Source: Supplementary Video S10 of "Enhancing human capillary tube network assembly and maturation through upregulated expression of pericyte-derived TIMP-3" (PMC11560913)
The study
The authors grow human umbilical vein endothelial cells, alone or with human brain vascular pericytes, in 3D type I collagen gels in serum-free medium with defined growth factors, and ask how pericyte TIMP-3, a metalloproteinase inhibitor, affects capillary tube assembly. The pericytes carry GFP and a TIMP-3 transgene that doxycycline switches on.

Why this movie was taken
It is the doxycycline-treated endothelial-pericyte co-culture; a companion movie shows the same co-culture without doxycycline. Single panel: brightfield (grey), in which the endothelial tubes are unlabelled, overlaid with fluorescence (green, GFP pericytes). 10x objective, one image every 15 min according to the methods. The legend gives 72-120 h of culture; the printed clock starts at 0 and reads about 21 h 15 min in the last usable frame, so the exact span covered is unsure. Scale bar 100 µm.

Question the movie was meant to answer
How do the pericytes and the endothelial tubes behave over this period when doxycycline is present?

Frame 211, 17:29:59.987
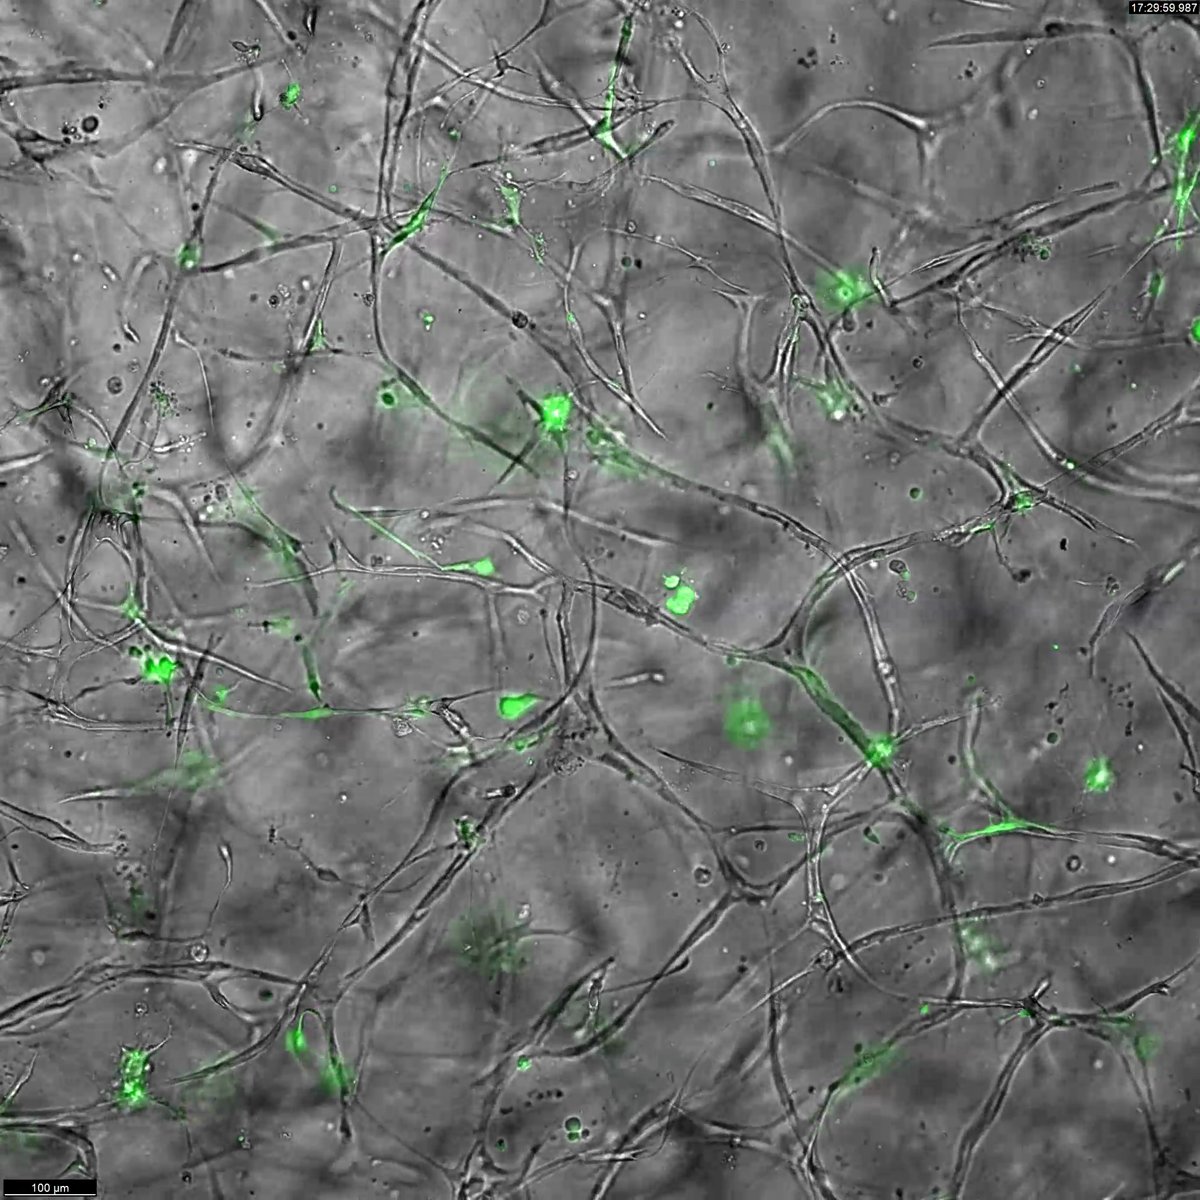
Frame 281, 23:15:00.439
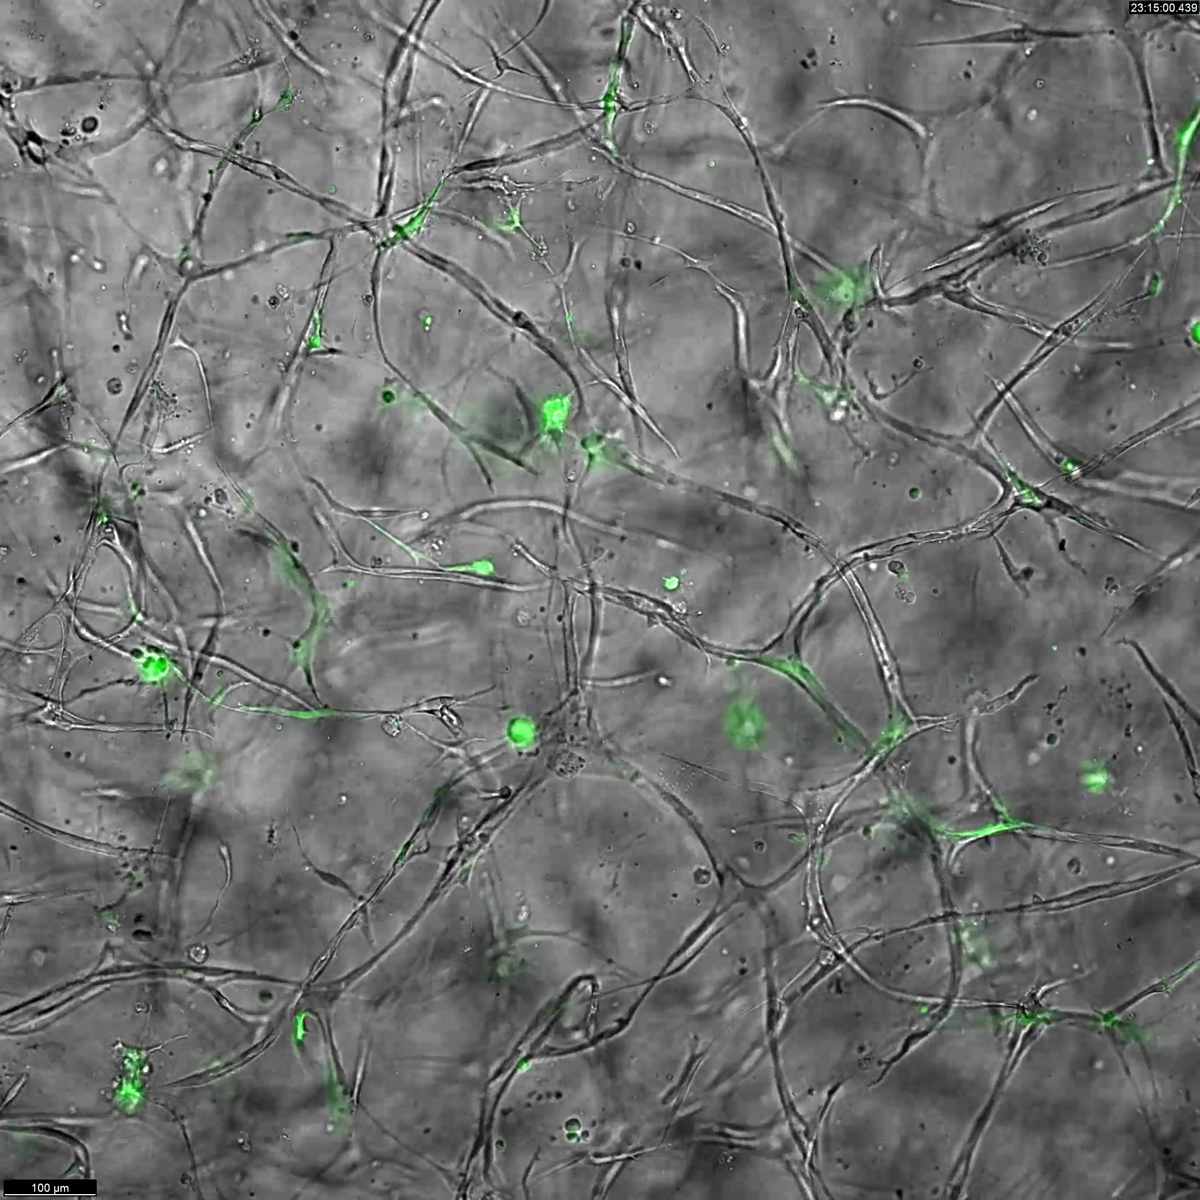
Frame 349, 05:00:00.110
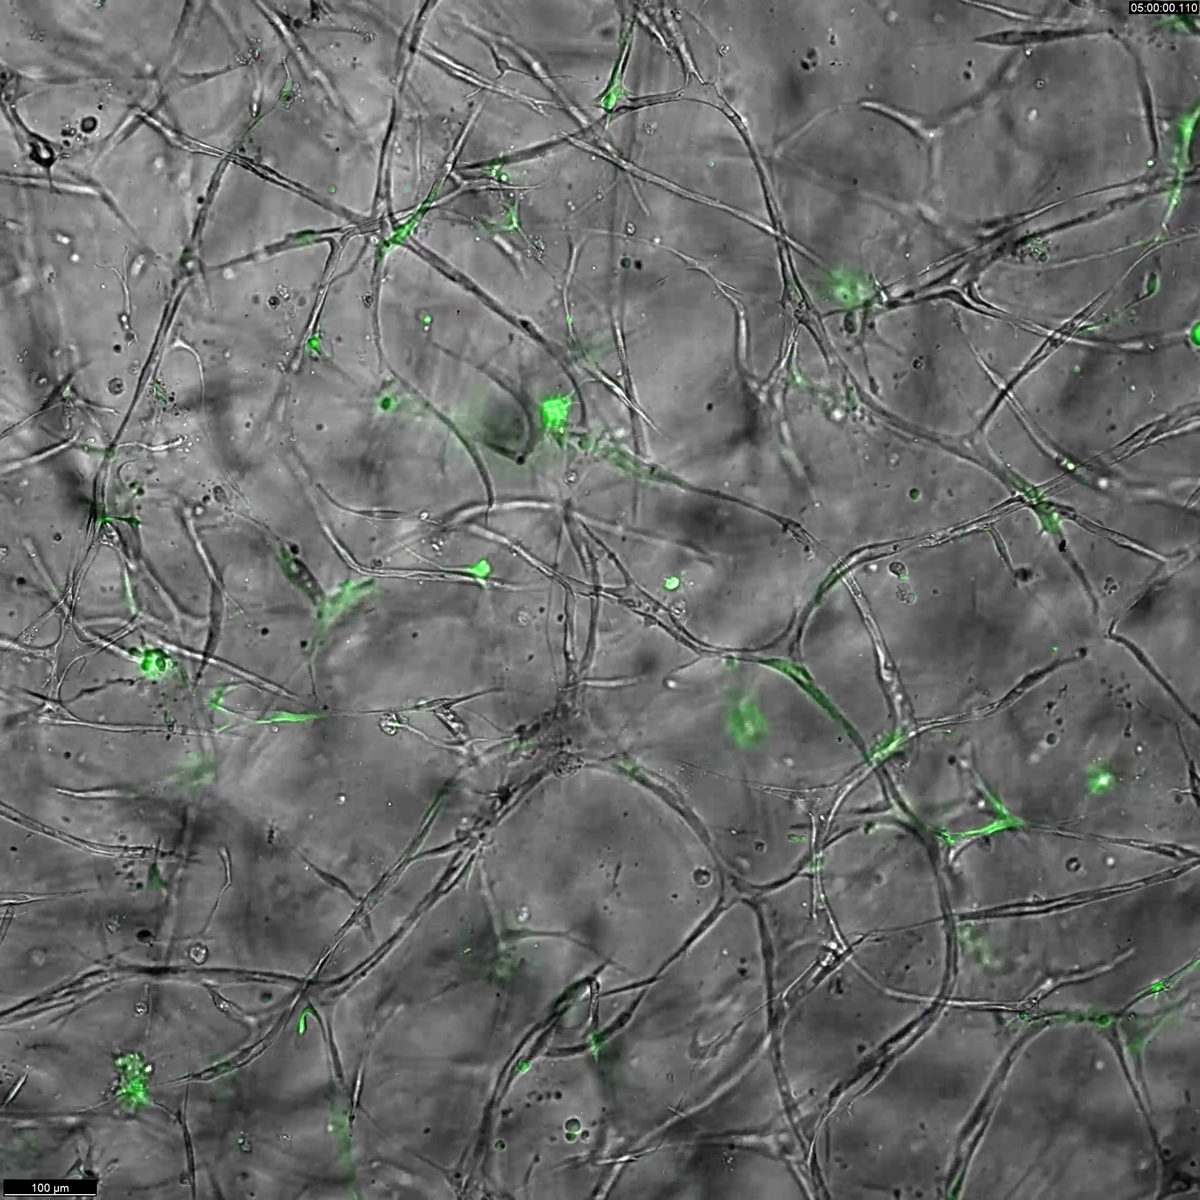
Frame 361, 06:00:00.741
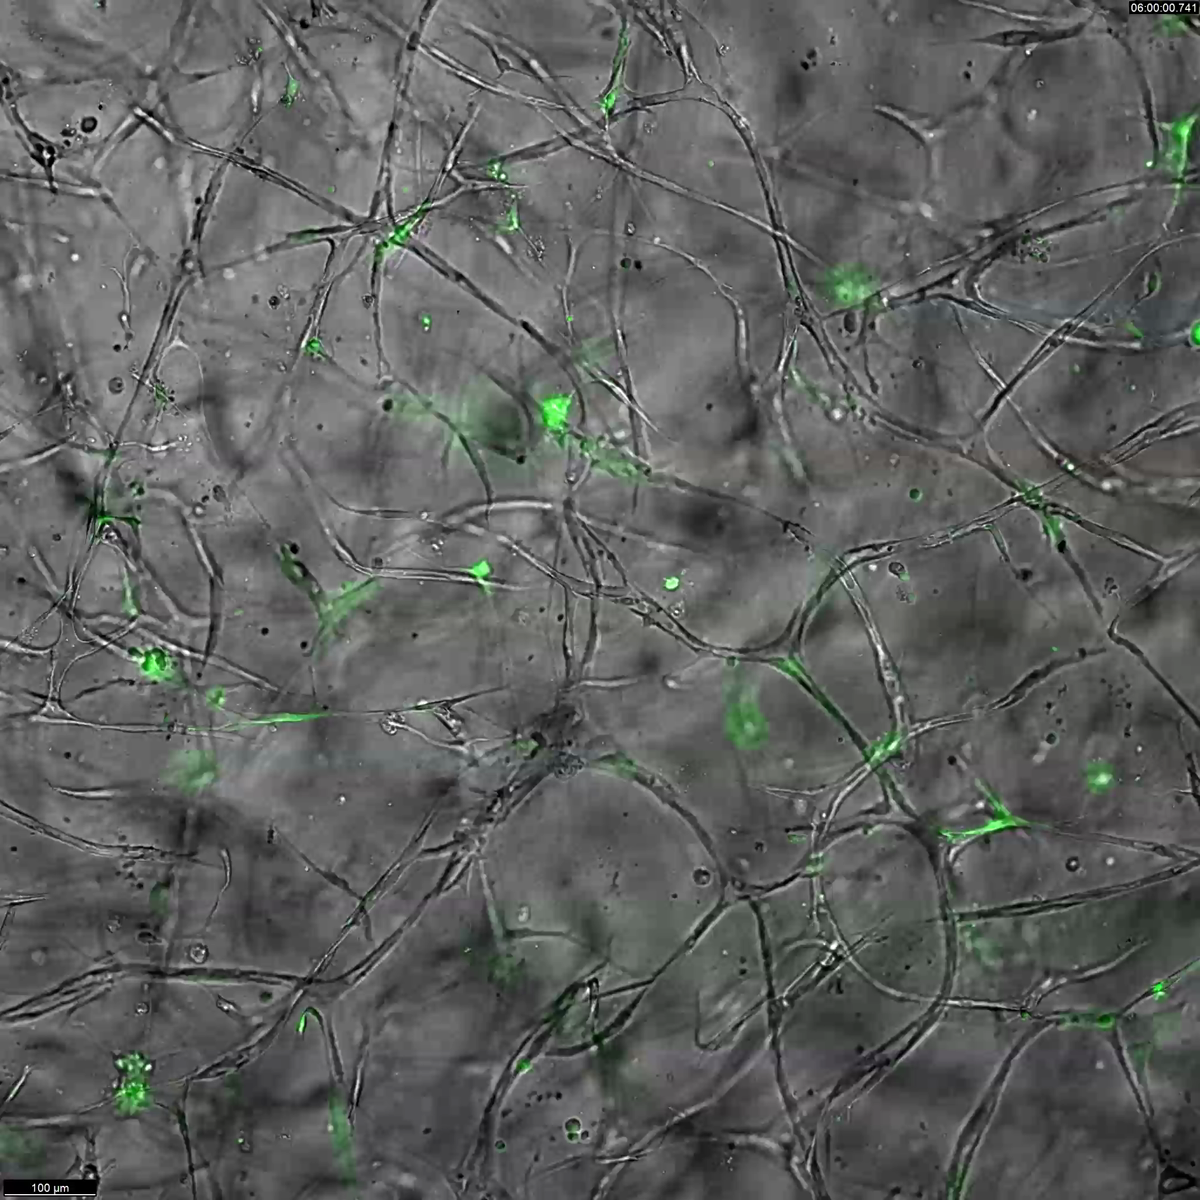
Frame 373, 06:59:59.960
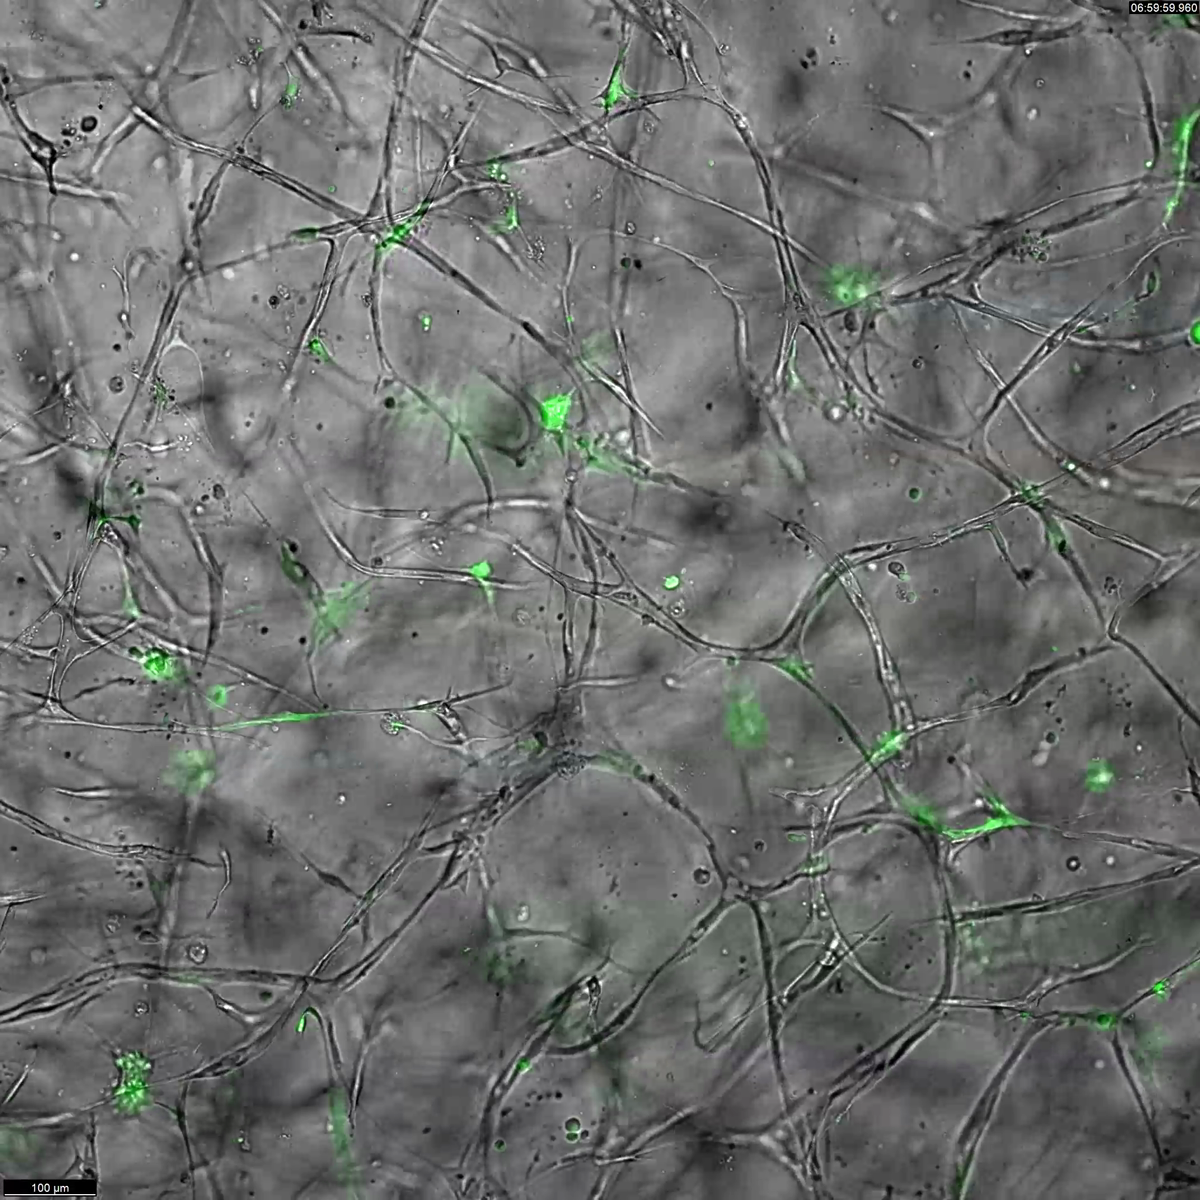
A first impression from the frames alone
Endothelial strands converge on junctions that already carry a pericyte. Seen: the upper-centre junction bears pericyte GFP from the first frame. It gains strands until it is a many-spoked star by the second day, and its pericyte changes from an elongated streak to a compact, star-like patch over the crossing. The right-hand junction that collects several branches also gains pericyte signal, and the left hub carries a pericyte late. Inference: pericytes may mark, attract or stabilise the points where sprouts join, through matrix tension, deposited matrix or paracrine cues, rather than only coating finished tubes. A matrix-bound protease inhibitor held at these nodes could also protect them. Alternatively, pericytes simply settle where most tube surface is available.

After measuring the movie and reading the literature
No sign that pericyte junctions attract more strands
In this one culture, 3 of 13 vessel junctions carrying a pericyte gained a branch against 9 of 36 without one, and one clear multi-branch junction formed with no visible pericyte, so a few striking examples do not show that pericytes draw branches together, although a moderate effect cannot be excluded.

Tests first: tracking in 3D, ablating node pericytes and staining TIMP-3 at nodes cannot be done with this movie. The comparison that could be run, strand gain at junctions with and without a pericyte, does not support the claim.

Human endothelial tubes and GFP pericytes were followed for about 45 h with doxycycline. Of the reader's three examples, one fits clearly. The upper hub has a pericyte from the first frame and gains about two strands, but it already had at least five arms, and the lower-left tube joins a neighbouring arm 45-50 um away. Its pericyte goes from a streak (aspect ratio 4-5) to a compact patch (1.7), mostly after the strands arrive. The right junction had GFP throughout, and its new arm grows out of the node. The left hub has no GFP at its measured centre.

I picked 49 junctions at 15 h on images without green and scored strand gain over the next 30 h: 3 of 13 GFP-positive, 9 of 36 GFP-negative (p=1.0). With so few positive sites, a several-fold effect either way is not excluded. A junction on the right forms from several tubes with no visible pericyte, and the lower-centre hub persists after its bright neighbouring pericyte vanishes. Endothelial cells alone also make multi-strand nodes.

Some measurements lean the other way. Over 15 h the automated GFP effect is slightly positive in this movie (+0.14) and without doxycycline (+0.28), both intervals including zero; over 45 h it is -0.52 and -0.02. The early movie gives +1.28, but has 15 positive sites and static green clumps. The automated count missed the upper-hub gain.

GFP is about twice as common at detected junctions as on distant tubes in three of three GFP movies. This may be inflated, because pericyte bodies look like branches. Settling where tube surface is plentiful is my inference: better-connected nodes later gained slightly more GFP only in this movie over 15 h.

The paper reports more branching and recruitment with doxycycline. Figures 2-6 and Supplementary Figures 1-2 contain no junction analysis. The lab's review says endothelial cells form networks alone and then attract pericytes that travel along tubes. My reading follows that known picture; the small junction count is all that is added.

One lead remains, from two chosen nodes: new sprouts left pericyte-bearing junctions, once along an earlier pericyte process.

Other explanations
1. Pericytes attract or stabilise joining sprouts (reader's inference), about 15%. For: upper hub and (1020,500) hub bear GFP before gaining strands; S14 +1.28; positive 15 h estimates in main and S9. Network-wide, blocking recruitment gives shorter, wider tubes (Fig. 6), but that is not a node-level test. Against: 3/13 v 9/36; negative or null 45 h estimates; S14 has static green clumps and granular debris that can read as lasting junctions.

2. Pericyte nodes emit sprouts, about 5%. For: two outgrowths, (885,760) at f79-235 and (1020,500) at f235-361, the second along a route where a thin green process pointed at f40-157. Against: 2 chosen cases, no denominator, single plane.

3. Focus and overlap artefact as the main explanation, about 5%. For: brightness and focus vary, some crossings lie at different depths, and the lower-centre hub mask falls to 0.4 with tubes visible. Against: several joins are continuous over many frames.

TIMP-3 protection of nodes: untested. Junction GFP enrichment also occurs without doxycycline.

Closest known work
Nearest opened: PMC9441561 (passages), same lab's review. Same: ECs form lumens and multicellular networks without mural cells, then attract pericytes, which migrate up and down tubes. Different: no junction-level count in the passages read. Left as new: only a small negative count at junctions (3/13 v 9/36), one movie.
PMC11560913 (source, opened): same culture; network-level branching and recruitment only.
PMC11219904 (passages): time-lapse of pericyte recruitment; no junction result in passages read.
Abstract openings only, not opened: PMC13345136, pericyte projections wrap branches at capillary bifurcations, contractility; PMC5691060, pericytes promote and spatially restrict sprouting through VEGFR1; PMC6770602, pericyte-endothelial dynamics in aortic explants.

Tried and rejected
Automated degree at r=32 px found the known new node (0 to 3.1) but missed the upper-hub gain (2.4 to 2.3) and failed at the lower-centre hub, so its nulls cannot stand alone. Manual scoring used GFP-free images, but one scorer had already seen overlays, and several calls were ambiguous. Starting branch number was not matched in the manual count, only adjusted for in the automated one. S14's positive effect is reported but not relied on: clumps, 15 sites. Whole-field GFP+ area falls from 2.5% to 1.1%, biasing GFP gain at a site downward. TIMP-3 cannot be tested without staining.

